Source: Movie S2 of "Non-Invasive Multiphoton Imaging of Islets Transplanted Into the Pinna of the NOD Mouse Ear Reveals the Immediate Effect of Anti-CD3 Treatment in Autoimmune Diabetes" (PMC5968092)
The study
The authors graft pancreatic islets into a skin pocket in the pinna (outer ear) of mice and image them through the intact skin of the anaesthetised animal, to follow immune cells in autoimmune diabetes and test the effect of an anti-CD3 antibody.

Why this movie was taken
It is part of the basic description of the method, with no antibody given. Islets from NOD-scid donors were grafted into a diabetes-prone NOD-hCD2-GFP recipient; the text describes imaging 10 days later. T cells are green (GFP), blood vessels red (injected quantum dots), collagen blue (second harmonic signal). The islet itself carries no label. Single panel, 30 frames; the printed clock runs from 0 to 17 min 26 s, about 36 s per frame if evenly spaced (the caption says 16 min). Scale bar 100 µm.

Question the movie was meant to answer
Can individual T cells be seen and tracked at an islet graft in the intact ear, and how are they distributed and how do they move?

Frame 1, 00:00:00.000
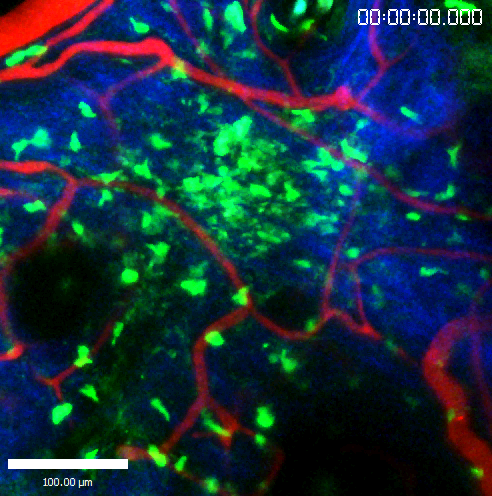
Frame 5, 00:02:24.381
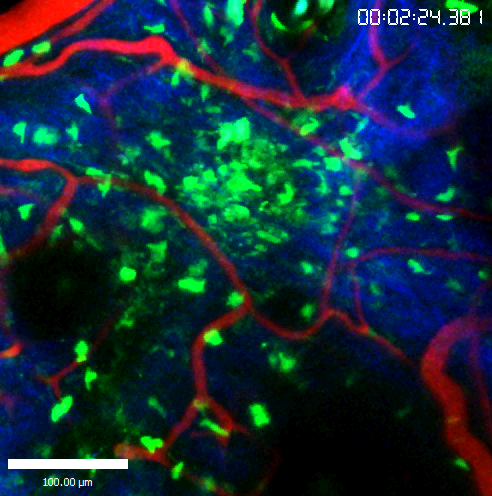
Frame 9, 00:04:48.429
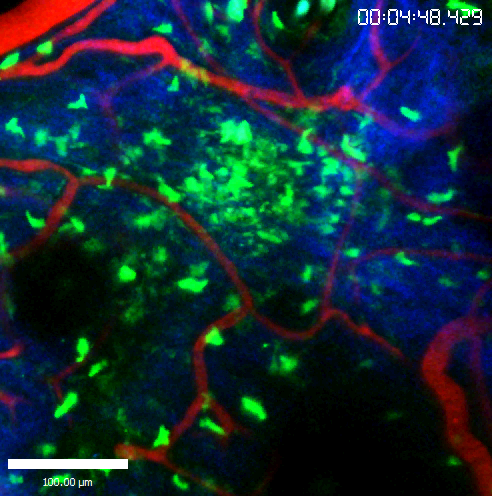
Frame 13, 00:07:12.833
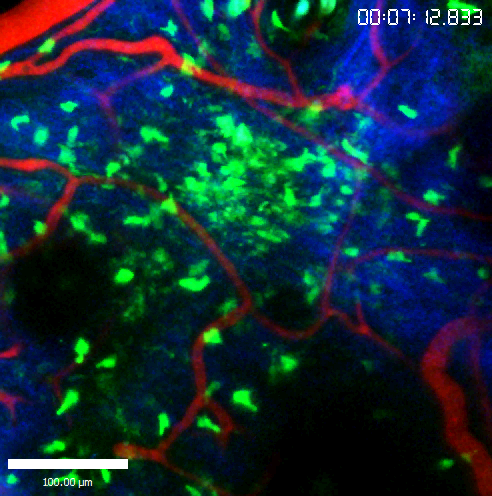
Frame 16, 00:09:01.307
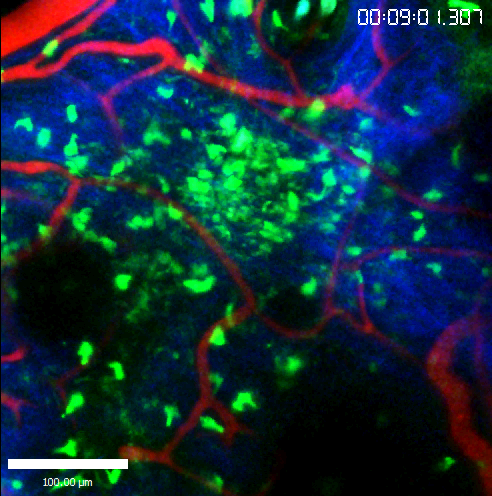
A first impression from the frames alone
A bright T cell stays against a dim GFP-positive body and curves around it. Frames: a bright T cell lies against a weaker, hazier body from the first frame. Over about 12 minutes it changes from a wedge to a crescent whose hollow side faces that body, and it barely travels. From about frame 24 the two outlines blend. The notes mention the curling but not the partner. Established: T cells often slow and flatten against antigen-bearing cells, whereas chance contacts in this field part within minutes. Inference: this may be a lasting conjugate outside the dense patch, for example with an autofluorescent macrophage or another antigen-presenting cell, or with a GFP-low T cell. Two cells stacked at different depths would look similar.

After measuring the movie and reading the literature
A T cell curls beside a dim neighbour
In living mouse ear skin, one bright T cell stays beside a dim, stationary green body for the whole 17-minute movie and slowly curls around it, but this flattened movie cannot show whether the two touch or what the dim body is.

What cannot be tested comes first. Contact and partner identity need z-slices, a spectrum or a myeloid label, and this movie is a single flattened panel with none of them. What follows concerns one pair of bodies.

The pair is real and easy to see. Below the dense infiltrate, outside the bordering capillary, a bright T cell lies against a dim green body. It changes from a wedge to a crescent, with solidity falling from 0.92 to 0.76 at frame 21, and its hollow side keeps facing the dim body to within about 45°. It moves about 13 µm in 17 min. It adjoins the same body for 27 of 30 frames, while the best of 31 other tracks reaches 8. Across six threshold settings the focal run is 17 to 28 frames against 7 to 11 for the best other.

The dim body is not part of the bright cell: it keeps its place and shape while the T cell moves. Drift and bleaching do not explain the pair.

Attachment is undecided. A darker gap is resolved in 27 and 28 of 30 frames at two central columns. But it closes on the right from frame 19, where the advancing lobe overlaps or meets the body, and is mostly unresolved at the left edge. Green in the gap stays below the summed halos in 30 of 30 frames, so no bridge is visible. Yet a passing pair of cells shows a similar gap, so the gap cannot exclude contact.

Several measurements reduce the interest. Six of 40 tracks were slower, and 19 of 31 other tracks bent more. Long bright-dim neighbour runs occur in 3 of 3 other movies measured, and look like separate stationary cells side by side; in S8 one is bean-shaped with its hollow towards a hazy body. Chance gives at least one static neighbour among 20 outside cells about 12% of the time.

I commit to two slow GFP-positive cells side by side, contact incidental or absent (about 55%). Lasting contact between two T cells is next (about 20%), then a conjugate with an antigen-presenting cell (about 15%), for which no pixel evidence identifies a partner.

Figure 2B of the source paper shows the pair at time zero without comment; the text says only that infiltrating cells behave like activated cells engaging a target. T cells apposed to antigen-presenting cells around diseased islets are known from the pancreas, and rare long contacts with beta cells too. What would be new is only the ear-graft site and the curling of one cell. The first reader's observation holds; its interpretation remains open.

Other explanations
1. Lasting conjugate of the T cell with an antigen-presenting cell (macrophage or dendritic cell), about 15%. For: 27 of 30 frames together, pocket facing the body. Against: red about 0 in the body, so no sign of broad autofluorescence, though the display may clip weak red; similar dim neighbours are common in other movies. A central gap could be an unlabelled part of a partner.
2. Real, lasting contact between two T cells, one GFP-low or deeper, about 20%. Same evidence; not separable from the main reading without z-slices.
3. T cell bending round an unlabelled obstacle, the dim body incidental, about 7%. For: the hollow is dark; bending is common (19 of 31 tracks). Against: nothing shows an obstacle.
4. Dim body is an out-of-focus part of the same T cell, about 2%. Against: it stays fixed while the cell moves about 13 µm.
5. Drift, bleaching or repeated frames, 1% or less. Drift about 3 px or less, mean green 43 to 49, every frame differs.
Chance: the cell's mask placed at random outside the patch adjoins a static dim object 0.63% of the time. For the 20 tracked cells outside the patch, the chance of at least one such neighbour is about 0.12 (inference), not rare for a case picked by eye.

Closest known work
Nearest: PMC5778106 (opened). Two-photon imaging of diabetic pancreas: CD4 T cells arrest in exocrine tissue, MHC class II-dependently, and over 60% of CD4 and over 40% of CD8 T cells lie in close apposition to F4/80+ or CD11c+ cells. Same: slow T cells outside the dense islet infiltrate, possibly beside APCs. Differs: pancreas; labelled APCs; contacts scored in sections. Left as new here: only the ear-graft site and the slow curling of one cell, with an unidentified partner.
PMC3009738 (opened): in vivo islet imaging; a minority of T cells contact beta cells for over an hour; dendritic cells nearly static. Differs: the labelled T cell partner is a beta cell.
PMC6365440 (opened): T cells in direct contact with perivascular CD11c+ cells in NOD islets. Differs: concerns entry from vessels.
PMC6743022 (not opened, abstract opening only): brief to synapse-like T cell contacts with dendritic cells in lymph nodes. Differs: tissue and labelled partner.

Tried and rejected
First census missed the known pair and was replaced. Gap as evidence against contact: dropped, because a passing pair gives a similar gap and the gap closes at the edges of the focal pair. Colour as an identity test: green/blue 2.35, inside the 0.94 to 7.43 range of other dim bodies. Slowness and bending as signs of engagement: common in the field. Out-of-focus part of the same cell: rejected. S5: not measurable.

